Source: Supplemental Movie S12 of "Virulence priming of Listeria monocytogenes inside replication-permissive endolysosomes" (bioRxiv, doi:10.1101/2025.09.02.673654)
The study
The authors infect human epithelial cell lines with Listeria and film bacteria that are either free in the cytosol or enclosed in membrane compartments called eSLAPs, asking how these compartments are maintained and what state the bacteria inside are in.

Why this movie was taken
It follows production of ActA, a bacterial surface protein that assembles host actin, in live cells. LoVo cells (human colon adenocarcinoma) were infected at 20 bacteria per cell. The bacteria constitutively make mCherry (magenta) and carry ActA fused to the FAST2 tag under the actA promoter; FAST2 (orange) fluoresces once an added dye binds it. F-actin is cyan. No vacuole membrane marker is shown. Single panel, spinning disk microscopy, maximum projection of a z-stack. The printed clock, apparently time post-infection, runs from 4 h 00 to 6 h 15 in 28 frames, which works out at about 5 min per frame. Scale bar 10 µm.

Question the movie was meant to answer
Do the bacteria make ActA during this period, and if so when and where in the host cell?

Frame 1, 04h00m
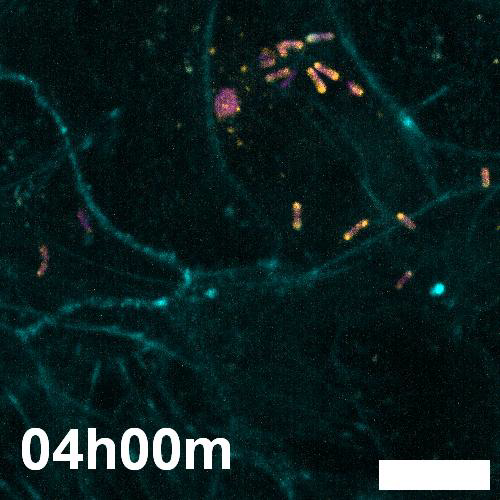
Epithelial LoVo cells, outlined by F-actin along their borders and in thin cortical bundles, are hosting a small population of Listeria. From other work, Listeria enters in a vacuole, usually escapes with listeriolysin O, and in the cytosol the regulator PrfA strongly switches on actA. ActA, anchored in the bacterial surface, then activates the host Arp2/3 complex, so actin forms first a cloud and then a comet tail that drives the bacterium around the cell and into neighbours. Bacteria that stay enclosed in eSLAPs may be cut off from that actin, and the movie asks whether and where they make ActA.

ActA production has already begun at 4 h, so its onset is missed for many bacteria. Several rods carry ActA-FAST2, strongest at one or both poles, in line with ActA's known polar accumulation, whereas others show almost only mCherry, so expression is uneven. Most rods lack an obvious actin coat and none has a clear tail; one at the edge of the loose group may have actin at one end. ActA therefore seems to precede actin assembly, or actin cannot reach it. The large round mCherry body also carries ActA-FAST2, though only about half as much relative to mCherry as a typical rod. Some rods show mCherry with almost no ActA-FAST2, so bleed-through alone should not produce this. The body could be packed bacteria in a compartment or a damaged, rounded bacterium; without a membrane marker, neither its enclosure nor that of the rods can be judged.

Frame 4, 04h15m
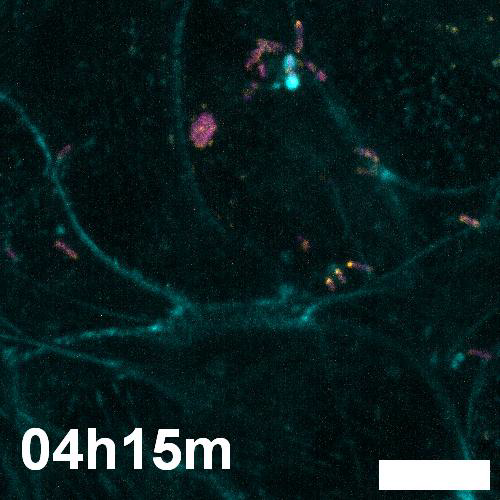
Host actin is now being engaged by some of the Listeria, which favours ActA preceding actin assembly over a general block. By 4h05 actin overlaps rods in the loose group and a bacterium at the cell junction, and the group reshuffles between frames. Actin-driven motility could explain this, but no clear tail is resolved. From 4h10 two dense actin bodies sit end to end among the group, about 3 µm in all. They contain mCherry, so they are probably actin coats around one dividing bacterium or two bacteria. The similar doublet beside another rod, in the neighbouring cell, contains no mCherry and may be a host actin structure.

Rods near the lower border barely move and lack actin coats despite polar ActA, with only a faint actin haze among their poles by 4h15. One with ActA at both poles is replaced by two short rods, each with one ActA-rich end, probably daughters that each inherited an old pole. Elsewhere ActA-FAST2 on rods falls to about half its earlier level relative to mCherry, so focus alone does not explain it; bleaching, ActA loss or reduced expression remain possible. The round mCherry body dims less, so relative to mCherry it now carries about as much ActA as the rods, and it stays free of actin.

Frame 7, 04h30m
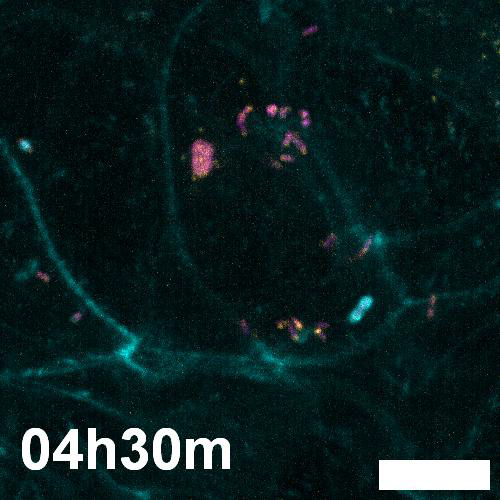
Host actin is now being recruited to individual Listeria in minutes, and the recruitment is selective. Beside the lower group, a rod without an actin coat at 4h20 is probably the one enclosed by F-actin at 4h25, with mCherry still visible inside. This fits a bacterium whose ActA has gained access to Arp2/3, perhaps on reaching the cytosol. At 4h30 it still has an all-round coat, no tail and little net movement, so symmetry is not yet broken. Its ActA-FAST2 was weak beforehand, whereas its neighbours with bright ActA poles remain uncoated, so ActA signal alone does not predict actin assembly. Those neighbours do reorient, their ActA-rich poles lying near faint actin patches.

In the upper group the dense actin bodies are already gone by 4h20, so a dense coat can disassemble within five minutes or leave with its bacterium. Only a faint actin signal stays on a rod there until 4h25, and the rods spread apart. A bacterium near the left-hand cell border has gained an actin cap. The whole layer shifts, so displacement alone is not evidence of motility. The large mCherry body remains free of actin and without polar ActA.

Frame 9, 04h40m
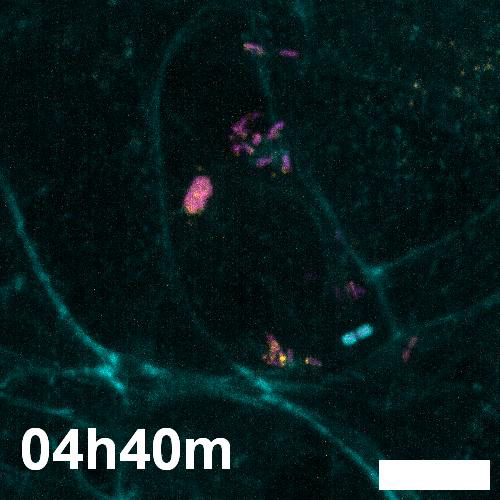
The actin-coated Listeria is probably dividing rather than starting to move. By 4h40 its coat has split into two lobes, with mCherry showing through the gap at mid-length. From other work, ActA is sparse at the division site and new poles, so Arp2/3 would assemble little actin there. The bacterium has turned, but it has barely moved relative to nearby cell junctions and has no tail. Two coated daughters end to end would look similar.

The lower group still behaves differently. Its rods splay apart at 4h35, then draw together, with intense ActA-FAST2 at some poles and contact points. They still have no coat, only the faint actin haze that has lain among their poles since 4h15. The brighter spots could mean continued ActA production, focus or overlapping poles. Sharing a compartment might explain both the clustering and the lack of coats, but the haze argues against complete exclusion. ActA can also bind ActA and aggregate bacteria outside cells (PMC3561219), which is another possible reason for the clustering.

The upper group also tightens, with mostly weak ActA and only hazy actin nearby. Rods beside the junction rearrange within minutes, without visible tails. The large mCherry body rotates, remaining intact and uncoated.

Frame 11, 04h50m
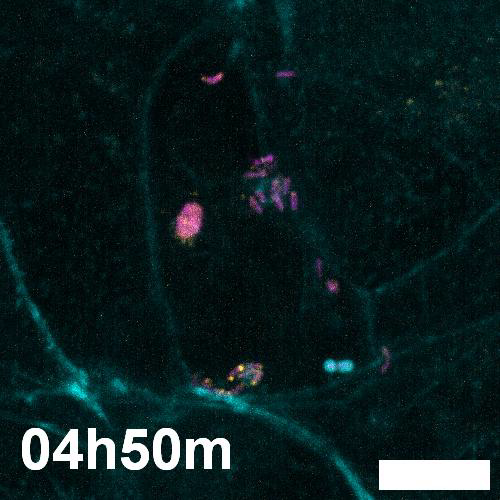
Host actin is now accumulating in the lower group of Listeria, which weakens my guess that a shared compartment was shutting it out. The faint haze among these rods is little changed at 4h45, but by 4h50 it covers about three times the area, and several rods curl around it with ActA-FAST2 concentrated in spots, probably poles. Others string out along the cortical actin bundle. Polar ActA may be recruiting more Arp2/3 here, long after the poles became bright, although overlap with cortical actin in the projection is possible. Rods in the upper group likewise splay around a weak haze, and the group moves roughly 2 µm relative to the large mCherry body. Local actin assembly could be pushing them, but no tail is resolved.

The coated bacterium keeps a dense shell, now two rounded lobes with a sharper waist. This supports late division or paired daughters; it still mostly drifts with the nearby junction.

The large body remains uncoated, with a faint ActA-FAST2 fringe at one end, too weak to interpret.

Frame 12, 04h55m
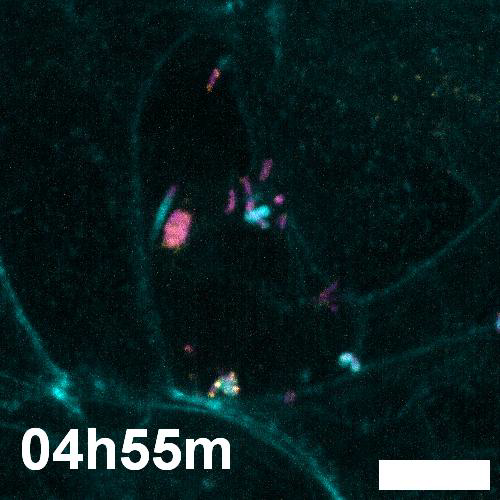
Actin-based motility is now clear: a Listeria beside the large mCherry body leads an F-actin comet tail about 4 to 5 µm long. ActA has probably become polarised enough for Arp2/3 to build actin behind one end, pushing the rod away from the tail. Neither was there at 4h50; from other work, Listeria can cross tens of micrometres in five minutes, so its origin is untraceable. Its ActA-FAST2 is barely visible, so a weak signal does not mean too little ActA for movement.

Dense actin also returns to the upper group, around only some rods, supporting selective, transient recruitment. In the lower group, actin brightens among ActA-rich spots, strengthening the case for local assembly. Rods strung along the cortical bundle have gone and isolated bacteria appear nearby, so some may have dispersed.

The coated pair now bends at its waist, favouring separating daughters, still without a tail. The large body remains uncoated; the adjacent tail shows that actin can assemble right beside it.

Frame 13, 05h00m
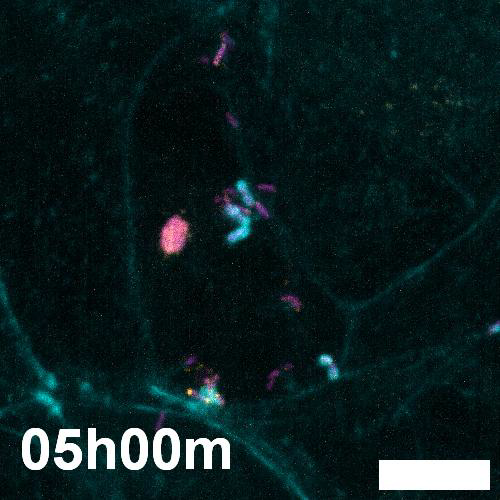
Actin recruitment is spreading through the upper group of Listeria: where one compact actin mass covered part of it at 4h55, several rod-length actin structures now lie among the bacteria, some with mCherry inside. More bacteria have probably activated Arp2/3, and the bent structure, with mCherry toward its ends, could be two coated rods or short, thick tails. Directly adjacent rods stay bare, so recruitment remains selective, and ActA-FAST2 is weak on both kinds.

The motile bacterium beside the large mCherry body has left, and its tail is gone. This fits the rapid disassembly of comet-tail actin known from other work. The large body itself remains intact and uncoated.

In the lower group, actin is denser around the clustered rods, but one intense ActA spot at the edge has little actin, again separating ActA signal from assembly. One rod now lies across the cortical bundle, perhaps in the neighbouring cell, though its crossing was not seen. The coated pair hinges further apart, favouring separating daughters, still without a tail.

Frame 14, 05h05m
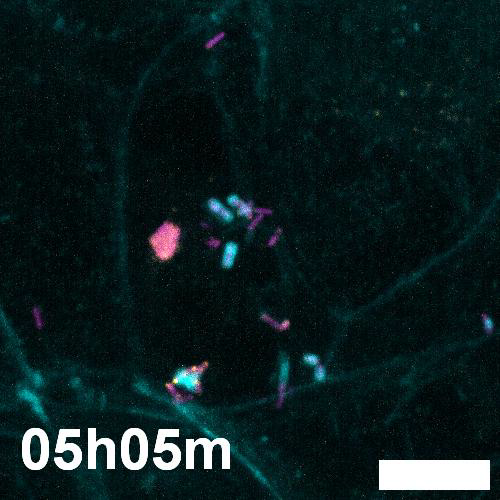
Actin assembly is now driving another Listeria: a rod at the lower cell border leads a straight F-actin tail about 3 µm long, its front overlapping the cortical bundle. The bare rods there at 5h00 are candidate sources, so an uncoated bacterium may have become motile within five minutes, though arrival from elsewhere is possible. The rod points toward the neighbouring cell, but the projection cannot show whether it has crossed.

In the upper group, the bent actin structure has resolved into separate, rod-shaped shells with mCherry inside, favouring individually coated bacteria over the short tails I considered. Their all-round coats suggest that symmetry is still unbroken, and nearby rods remain bare.

The lower group now surrounds a dense, shared actin mass, with ActA-FAST2 spots on the bordering rods, strengthening the case for ActA-driven assembly there. Crowded rods may be pushing against one another's actin rather than forming separate tails. The coated pair remains tailless, and the large mCherry body looks more angular but is still uncoated.

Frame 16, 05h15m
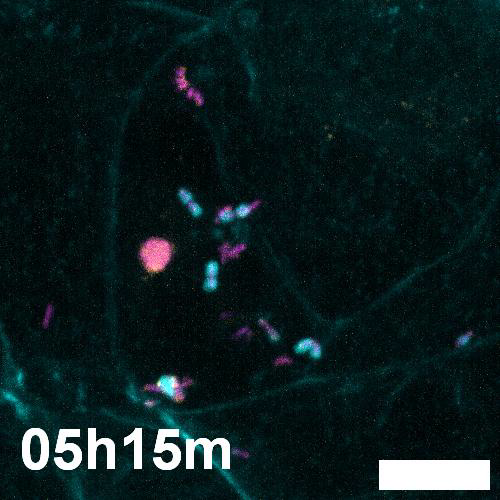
The actin-coated Listeria of the upper group are probably growing and dividing inside their shells. Two shells that were almost continuous rods at 5h05 have lengthened and gained a waist with mCherry showing through, one by 5h10 and the other by 5h15. This repeats the first coated pair, strengthening the link between bare mid-length and sparse ActA at the division site. Nearby, two bacteria now have actin over only part of their length, perhaps early asymmetry, but neither has a tail.

The tail at the lower border is gone by 5h10, and a bare rod lies beyond the cortical bundle. It could be the same bacterium, now in or under the neighbouring cell, but its crossing was missed. Near the junction, a rod among previously bare ones gains weak actin, so recruitment continues. Additional bare rods appear there, probably by movement, since five minutes is too short for growth.

The lower group keeps its compact actin mass with bordering ActA. The large mCherry body rounds up again, still uncoated.

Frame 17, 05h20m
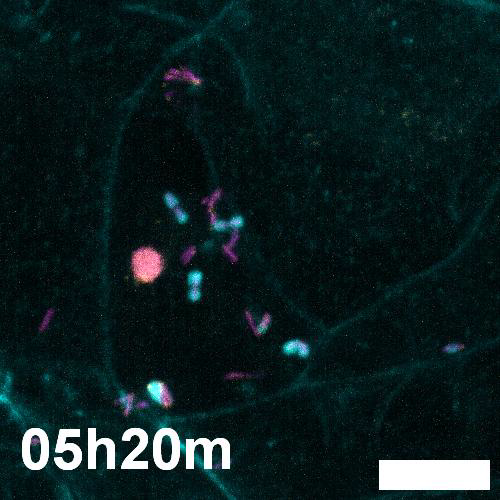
The lower group of Listeria is breaking up, and the actin mass it shared now belongs mainly to one or two bacteria. Dense actin sits against one flank of an mCherry rod or pair, with ActA-FAST2 along the contact and at the far edge, while other rods lie apart beside the cell border with hazier actin. Actin pushing off-centre could have separated them, but the mass is still too compact to call a tail.

In the upper group, the two bacteria I read as partly covered now look like actin lobes joined by an mCherry bridge, so bare rods overlapping a dividing or paired shell explains them better than early asymmetry. Bare rods splay from both lobes. The other two waisted shells persist almost unchanged, so actin-coated bacteria can stay tailless for at least several minutes.

Near the junction, the weakly coated rod now forms a V with a bare one. Each arm is about as long as the original rod, favouring a neighbour joining it over division. The large mCherry body stays uncoated.

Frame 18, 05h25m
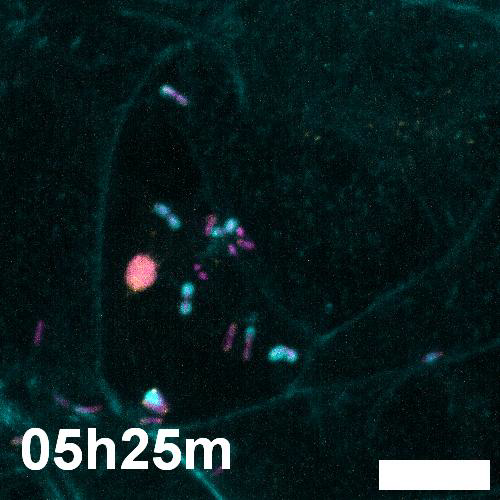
Near the junction, a Listeria appears to be breaking symmetry and starting to move. The V has opened into two nearly parallel rods: one is still bare, while the other, probably the weakly coated arm, carries F-actin at one end that trails into a faint tail about 2 µm long. Allowing for the layer's drift, it has shifted only 1 to 2 µm away from that tail, so this is slow or just-begun propulsion. Its ActA-FAST2 is barely visible, again showing that weak signal does not preclude movement. Near the upper cell tip, a loose cluster is replaced by one rod with actin over one half, also asymmetric but without a tail.

Shells in the upper group stay tailless; the lower one now has rounder lobes and a narrower waist, supporting division. Bare rods there have rearranged. The lower group keeps dispersing, with rods now beyond the cell border, though I cannot trace any crossing, and its compact actin mass still has ActA at its far edge. The large mCherry body remains uncoated.

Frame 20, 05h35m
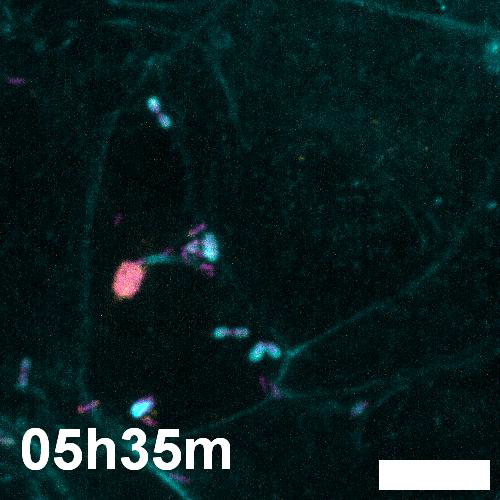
Actin coats can spread along individual Listeria over minutes, from one end to the other. Near the upper cell tip, the half-coated rod gains F-actin at its other end by 5h30, then forms two lobes with bare mCherry between, so it was an incomplete coat rather than stable symmetry breaking. Beside the coated pair, a rod follows the same sequence without a tail. If it is the bacterium I thought was starting to move, that polarity did not last, though one of the two waisted shells, both gone from their places by 5h30, could have moved there.

Comet motility probably resumes in the upper group: by 5h35 a tail about 3 µm long links the large body's edge to the group. A small mCherry tip at the body end could be a bacterium running into or over that body, with the tail fading behind it toward the group. Another mCherry rod lies beside the group end of the tail, however, so the direction of travel is uncertain. The large body drifts with the layer rather than being propelled. In the neighbouring cell, a previously bare rod gains actin. The coated pair hinges more sharply, still supporting separating daughters.

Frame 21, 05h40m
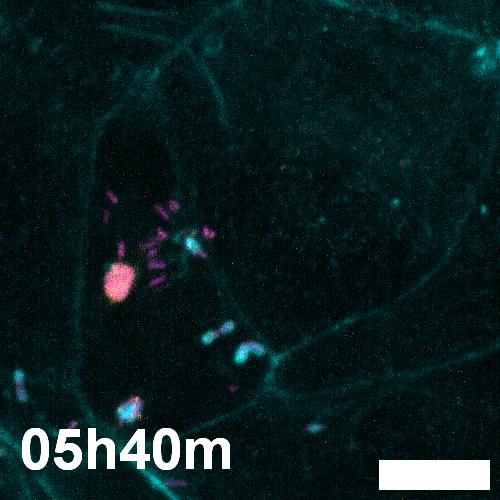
The upper group of Listeria has scattered: where rods clustered around actin shells at 5h35, about ten mostly bare rods now spread over roughly 8 to 9 µm between the cell's left border and one remaining actin-coated bacterium. Five minutes is too short for division to supply that many, so most were probably overlapping or outside the imaged volume, or arrived from elsewhere. Actin pushing could have dispersed them, with the actin then disassembling, as the tail beside the large mCherry body has done. Opening of a shared compartment is also possible but untestable without a membrane marker. These rods show almost no ActA-FAST2. The large body is not their source, as it stays intact and similar in size.

The coated bacterium at the upper cell tip has gone, whether by movement or loss of actin. The two pairs near the junction stay coated and tailless, one turning and both still joined. In the left neighbouring cell, F-actin now marks both ends of a rod, repeating the spread of a coat from pole to pole.

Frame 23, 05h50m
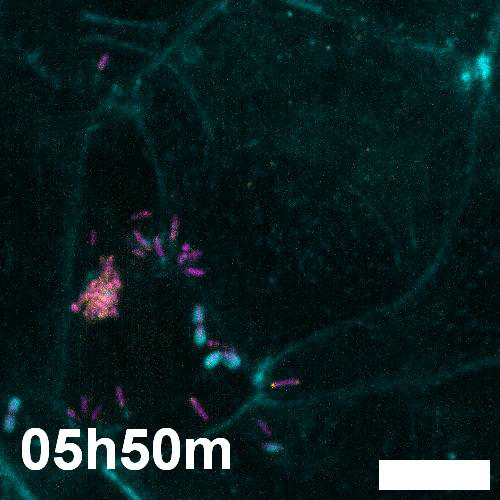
The large mCherry body has opened, showing that it was a tight pack of Listeria, probably held in a compartment, and not a damaged, rounded bacterium. It is still smooth and about 3 µm across at 5h45, but by 5h50 it is a ragged, granular clump of many small bacteria, some protruding from its edge. The enclosing membrane probably ruptured, perhaps through growth pressure or listeriolysin O, though no marker shows it. From other work, Listeria multiplies and secretes listeriolysin O in such long-lived vacuoles in LoVo cells before escaping (PMC7580998). ActA-FAST2 fills the intact body and stays mixed through the clump, about four times stronger relative to mCherry than on the bare rods nearby. Bleed-through from mCherry should be similar in both, so most of this signal is probably real ActA made before opening. The bacteria have no clear actin coats yet, only faint actin at one flank.

The lower group's compact actin mass shrinks to a patch by 5h45 and is gone by 5h50, leaving separated, mostly bare rods; the upper group's coated bacterium also loses its actin. Across the junction, a newly seen rod has a bright ActA pole but no tail. Both coated pairs persist, their waists narrower, supporting late division.

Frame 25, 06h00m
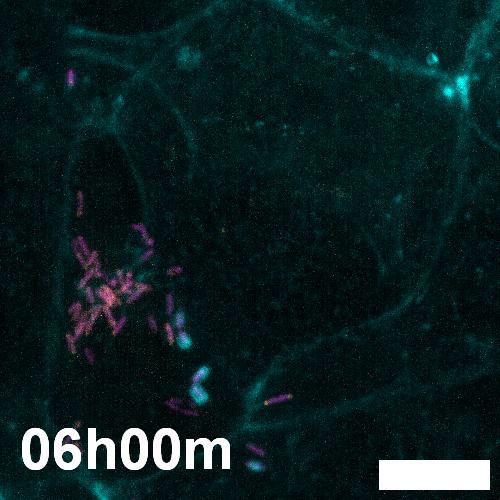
The Listeria released from the packed compartment are now spreading through the host cell. By 5h55 the clump has sent out arms around a dense core, and by 6h00 it is an open cluster of distinct rods spanning about 8 by 11 µm. Ten minutes is too short for growth to supply them, so most were already packed inside, although upper-group rods now mix in. This supports loss of confinement, while the remaining core may be bacteria not yet separated.

Many released rods carry more ActA-FAST2 relative to mCherry than nearby bare rods, all along their length. That weakens bleed-through as the explanation and suggests that ActA was made before the compartment opened. Wisps of F-actin appear among them from 5h55, so Arp2/3 may be starting to respond, but no complete coats or tails are visible; actin pushing or simple unpacking could spread them.

Both coated pairs stay tailless, the lower now sharply V-shaped. Across the junction, the rod with ActA at its poles remains uncoated and nearly stationary.

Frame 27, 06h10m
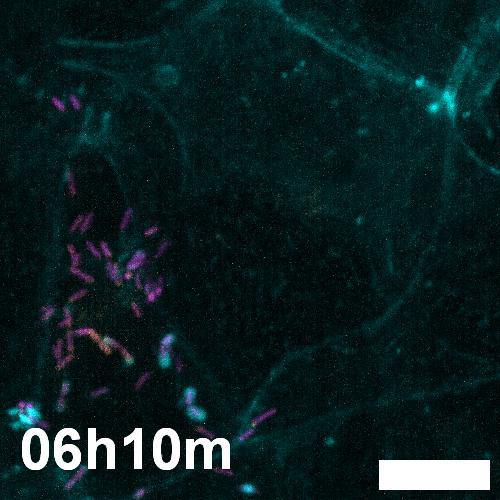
The released Listeria have now dispersed through most of the host cell, and a few are beginning to recruit actin. By 6h05 the dense core has come apart into a file of rods along the left border, supporting unseparated bacteria in the core. The looser group opposite has only about half as much ActA-FAST2 relative to mCherry, like the rods that were free before opening, so it is probably mostly the old upper group. By 6h10 single rods of both kinds spread over about 17 µm. Actin at 6h05 is a compact patch beside the file, caps on one of its rods and partial coats in the looser group. By 6h10 the patch is gone, while a chain of strongly ActA-bearing rods, the best candidates for released bacteria, has actin at some ends. For these, Arp2/3 probably responds within 15 to 25 minutes of release, though most rods remain bare and no clear tails appear. Short-lived tails could be missed between frames. ActA-FAST2 weakens on many rods while their mCherry stays steady, so bleaching, ActA loss or mixing with ActA-poor rods is likelier than focus.

Near the lower left border, several rods surround dense actin where only faint actin accompanied bacteria at 6h05, suggesting rapid assembly or arrival. Both coated pairs remain tailless. Across the junction, the ActA-poled rod now lies end to end with another rod, its ActA spot near their contact.

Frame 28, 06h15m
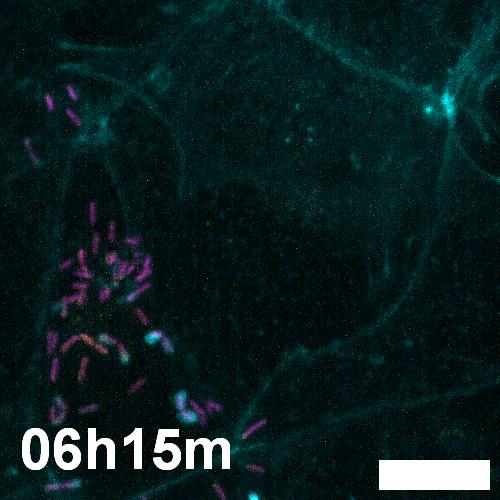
Actin assembly remains brief and selective among the Listeria, and most of those released from the packed compartment still lack coats about 25 minutes after it opened. The dense actin near the lower left border has disappeared within five minutes, together with its rods, through disassembly, dispersal or both. In the mixed upper cluster, one edge rod has actin at one end extending slightly past it, possibly an early tail. Its ActA-FAST2 is weak, so it may never have been in the packed compartment. In the chain, ActA-FAST2 stays strongest on rods with little actin while the adjoining rod keeps actin at both ends, so ActA signal still does not predict assembly.

The upper coated pair has bent to nearly a right angle, with dense actin on one outer end and a thinner coat on the other half. This supports separating daughters with unequal actin, still without a tail.

Near the upper cell tip, two bare rods have become four, too fast for division, so the others probably arrived or came into the imaged volume. Across the junction, the end-to-end partner is no longer visible, so that contact was brief.

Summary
Listeria uses ActA to turn host Arp2/3 into an actin-building machine, but here ActA presence and actin assembly were loosely coupled. At 4h00 many rods already had polar ActA and little actin. From 4h05, actin gathered transiently around some bacteria; one dense coat had gone by 4h20. One rod gained an all-round coat at 4h25, gained a waist by 4h40, and probably persisted as a tailless pair to 6h15. Clear comet tails appeared at 4h55, 5h05 and 5h35, each gone by the next frame five minutes later, while adjacent rods stayed bare.

Meanwhile the large mCherry body grew from about 2.2 by 2.6 µm to about 2.5 by 3.5 µm by 5h40, roughly 1.7-fold in estimated volume, so the bacteria packed inside were probably multiplying. This is compatible with the doubling time of about 100 minutes reported for Listeria in such LoVo vacuoles (PMC7580998). The body stayed free of actin, opened between 5h45 and 5h50, and by 6h10 its bacteria had spread through most of the host cell. A few recruited actin; most were still bare at 6h15. The enclosing membrane and its rupture are inferred.

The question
Partly answered. Bacteria do make ActA, but production began before 4h00, so its onset is missed. At 4h00 ActA-FAST2 marks the poles of scattered rods; relative to mCherry it more than halves by 4h15 and is about a tenth of its starting level from 5h00, on coated and motile rods too. The packed body starts at about half the rods' ratio. It dips until 4h25, then recovers, and at 5h20–5h40 is slightly above its starting level. Because the body grew, its total ActA-FAST2 signal rose nearly threefold, so the enclosed bacteria probably kept making ActA, without visible actin recruitment. From 5h00 the body's ratio is several times that of bare rods, too high for mCherry bleed-through. Many released rods carry the signal at 5h55–6h00. Display values are uncalibrated and some body pixels saturate. The missing membrane marker and the projection leave the location of individual rods, and direct proof of the body's enclosure, open.

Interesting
1. ActA signal diverges: it is maintained in the packed body while scattered rods lose most of theirs. Bleaching alone should not do this, so expression, ActA turnover or dye access may differ between the two settings. Moderate confidence. Test with FAST2/mCherry ratios, a membrane marker, a constitutive FAST2 control and a separate actA promoter reporter.

2. A coated pair probably stays joined for about 95 minutes after its waist appears, its end-to-end length rising only from about 3.3 to 3.6–4.0 µm. Cytosolic Listeria double in about 96 minutes in LoVo cells (PMC7580998), so this pair may be growing unusually slowly, although bending also shortens its measured length. A dense shell might hold daughters together or prevent symmetry breaking, or growth and division might be stalled. Moderate confidence in the persistence, low in the cause. Test with faster imaging, a septum marker and acute Arp2/3 inhibition.

3. Most released bacteria remain bare 25 minutes after opening despite having made ActA. In the study's Movie S14, two similar packs open at about 6h45 and several of their bacteria carry clear actin by 6h52, so slow recruitment is not a general rule, although labelling and display differ. Here ActA may be insufficiently polarised, host Arp2/3 or actin may be limiting, or remnant membrane may still cover some. Moderate confidence that they are bare, since brief tails could be missed and older rods mix in; low on cause. Test with a cytosolic-access probe, labelled Arp2/3 and imaging every few seconds after rupture.

